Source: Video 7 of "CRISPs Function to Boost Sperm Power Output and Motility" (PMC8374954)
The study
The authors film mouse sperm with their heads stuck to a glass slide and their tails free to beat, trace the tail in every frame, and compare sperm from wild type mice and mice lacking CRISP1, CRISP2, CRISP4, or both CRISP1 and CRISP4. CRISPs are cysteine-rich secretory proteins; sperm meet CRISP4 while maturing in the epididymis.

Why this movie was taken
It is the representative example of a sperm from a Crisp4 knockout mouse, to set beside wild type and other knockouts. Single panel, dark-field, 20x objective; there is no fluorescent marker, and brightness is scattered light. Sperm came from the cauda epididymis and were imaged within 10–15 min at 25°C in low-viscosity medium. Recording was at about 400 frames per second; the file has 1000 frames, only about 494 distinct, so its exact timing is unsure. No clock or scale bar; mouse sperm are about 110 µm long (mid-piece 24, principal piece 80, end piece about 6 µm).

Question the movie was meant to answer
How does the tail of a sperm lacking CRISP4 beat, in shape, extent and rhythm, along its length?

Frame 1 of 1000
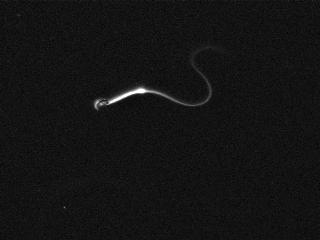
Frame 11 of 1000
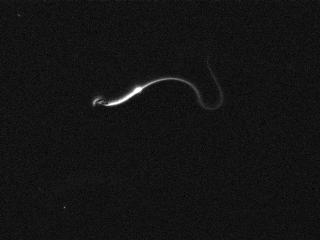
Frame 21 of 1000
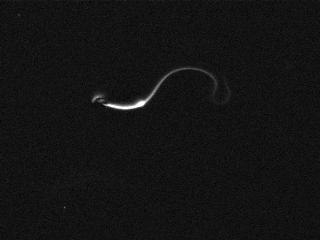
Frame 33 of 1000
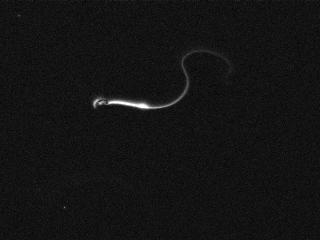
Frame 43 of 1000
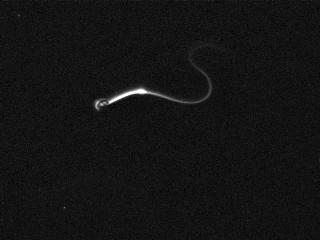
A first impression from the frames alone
Beats alternate deep–shallow, as in a period-two rhythm, and the alternation later breaks up. In the kymograph, the swings toward the outer face of the hairpin-side bend alternate in depth: deep near frames 27, 113 and 203, shallow near 67, 153 and 243. The long interval tends to end in the deep swing. After the recording gap the pattern changes. Deep swings near 327 and 447 have two shallower ones between them, and deep swings follow one another near 605–645 and 731–779. Strict alternation is not what independent random noise usually gives. It could mean that one beat leaves a memory for the next, through incomplete dynein reset, elastic recoil of the neck or anchor, or a slow ionic variable. Flagellar models can become unstable in this way, but the cause here is a guess, and six or seven swings is a small sample.

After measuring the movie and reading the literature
Brief deep–shallow alternation, no more than chance
For its first six beats this sperm's mid-piece swings deep, shallow, deep, shallow, but the pattern stops, and runs of six or more appear in 9 of 12 traces from six sperm, about as often as independent beats would give.

The test this claim needs, many time-stamped recordings per genotype, could not be run: there is one sperm per genotype. The tests that could be run do not support a period-two rhythm.

A sperm tail bends because dyneins on opposite sides of the axoneme take turns. If one beat left its motors incompletely reset, the next might be weaker, and deep and shallow swings could alternate. The first reader saw this in a Crisp4 knockout sperm.

The alternation is really there. In the first six swings the mid-piece reaches 4.6, 1.1, 5.9, 3.1, 6.2 and 1.2 px; tilt and annulus bend have the same order, and it shows by eye. It is not a file fault: repeats lie at 277–285 and 995–997, and the probable skip at 219 is mid-stroke. Afterwards reversals fall to 9 of 15, below the chance two-thirds, with no period-two signal (p=0.73–0.87).

Such runs are ordinary. Across six sperm and both faces, 9 of 12 traces contain an alternating run of six or more, and 140 of 211 possible reversals occur, which is what independent beats give. Six independent values alternate strictly 17% of the time, so the reader's argument from strict alternation fails.

Some results point the other way. The first six swings have p=0.010–0.037 if chosen in advance, but 0.09–0.27 as the best of 13 windows. A lasting alternation of the early size would be caught at least 96% of the time, yet one half that size only 46–67%, so weak memory remains possible. Cubic detrending lowers some p values to 0.02–0.05, and one wild type and one CRISP4-treated cell give negative correlations at some radii, the latter only with curved detrending. Other cells are positive. Nothing ties alternation to losing CRISP4.

In this movie, deeper swings took longer to make (r=0.83, 22 swings), while a deep swing did not delay the next beat (r=0.05). That may be simple kinematics; larger beats lasting longer is already reported in Chlamydomonas, and tethered mouse sperm beating is described as periodic but noisy.

The source paper plots irregular Crisp4 knockout loops of varying size and calls them irregular. I opened all six figures and found no analysis of beat order.

I conclude (inference, about 80%) that this is beat-amplitude noise with a chance run. Its cause was not tested.

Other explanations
(1) Real but weak or transient negative beat-to-beat memory, about 15%. For: in the first six swings all proximal measures agree (lag-one -0.60 to -0.71). V3 wild type, one face: -0.53, p=0.004 at R=28; -0.55, p=0.008 at R=36; not at R=45 (-0.07), other face p about 0.07–0.23. V12 Crisp4 knockout + CRISP4: -0.50 to -0.65 on one face at all four radii and -0.54, -0.64 on the other at R=70, 85 (p=0.006–0.038, quadratic), but 0.19 to 0.00 and -0.20, -0.30 (none significant) with linear detrending. V1 wild type, one face, R=18: -0.39, p=0.018 (all a check, uncorrected over many traces). Against: V8 reaches +0.44 and V5 +0.44; pooled lag-one over six movies -0.17 against about -0.12 to -0.20 for detrended noise (that run joined values across gaps only for the null, so it is approximate); V12 reversals are 13/22. Where negative values occur they are in wild type or CRISP4-treated cells, so nothing here ties the effect to loss of CRISP4.
(2) Spliced, dropped or repeated images, under 2%: none at an extreme in frames 1–271.
(3) Head rocking as sole cause, under 3%: head position also alternates early (-0.60) so rocking accompanies it, but annulus bend, a shape measure, alternates too.
(4) Lasting period-two instability, under 2%: lost after the gap (9/15 reversals, p=0.73–0.87).
Deep swing delaying the next beat: r=+0.05 at R=36 (range -0.14 to +0.11), not supported. Depth against the preceding opposite peak: r=-0.42, n=22, range -0.30 to -0.47 over radii; untested for significance and partly a mid-line shift, listed as unexplained.

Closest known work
PMC7616081 (opened, passages), Wan & Goldstein, Chlamydomonas, nearest: beat period and beat area strongly correlated; interbeat intervals correlated over many beats, in many cases with oscillatory autocorrelation. Same: noisy beats, larger beat = longer beat. Differs: alga, long records, intervals; period-two depth alternation not in the passages read. Left as new here: at most the same size–duration relation in one tethered mouse sperm, which may be kinematics.
PMC8159377 (opened, passages), tethered mouse sperm, same method: motion 'periodic but noisy', natural fluctuations within a sample; no beat-order test in passages read.
PMC5680276 (opened, passages), tethered human sperm: second harmonic, two per beat, not half-frequency.
PMC6023239 (opened, passages), mouse sperm 'chiral memory': rolls alternate CW/CCW; not beat depth.
PMC5383814 (abstract only): nonlinear amplitude model; not opened.
Ma et al. 2014 PRL, amplitude and phase fluctuations: seen only as a citation, not used as evidence.

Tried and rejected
Alternation after frame 300 on the same face: 9/15 reversals, no period-two signal. Deep swing delaying the next beat: r about 0. Repeated or dropped images as cause: none at extremes. Head pivoting alone: the shape measure alternates too. V3 and V12 as replications: face-, radius- or detrending-dependent. My own earlier statistics corrected: a check treated swings either side of the recording gap as consecutive and searched windows across it; a check repeats them gap-aware with the same conclusion. My earlier claim that only one face alternates was too wide (opposite face has a run of 8), and my earlier count of ten searches was wrong (seven). Limits: one sperm per genotype, 14–27 swings per trace, about 20 images per beat, no time stamps; reversals of very small size are counted, and the two faces of one sperm are not independent.

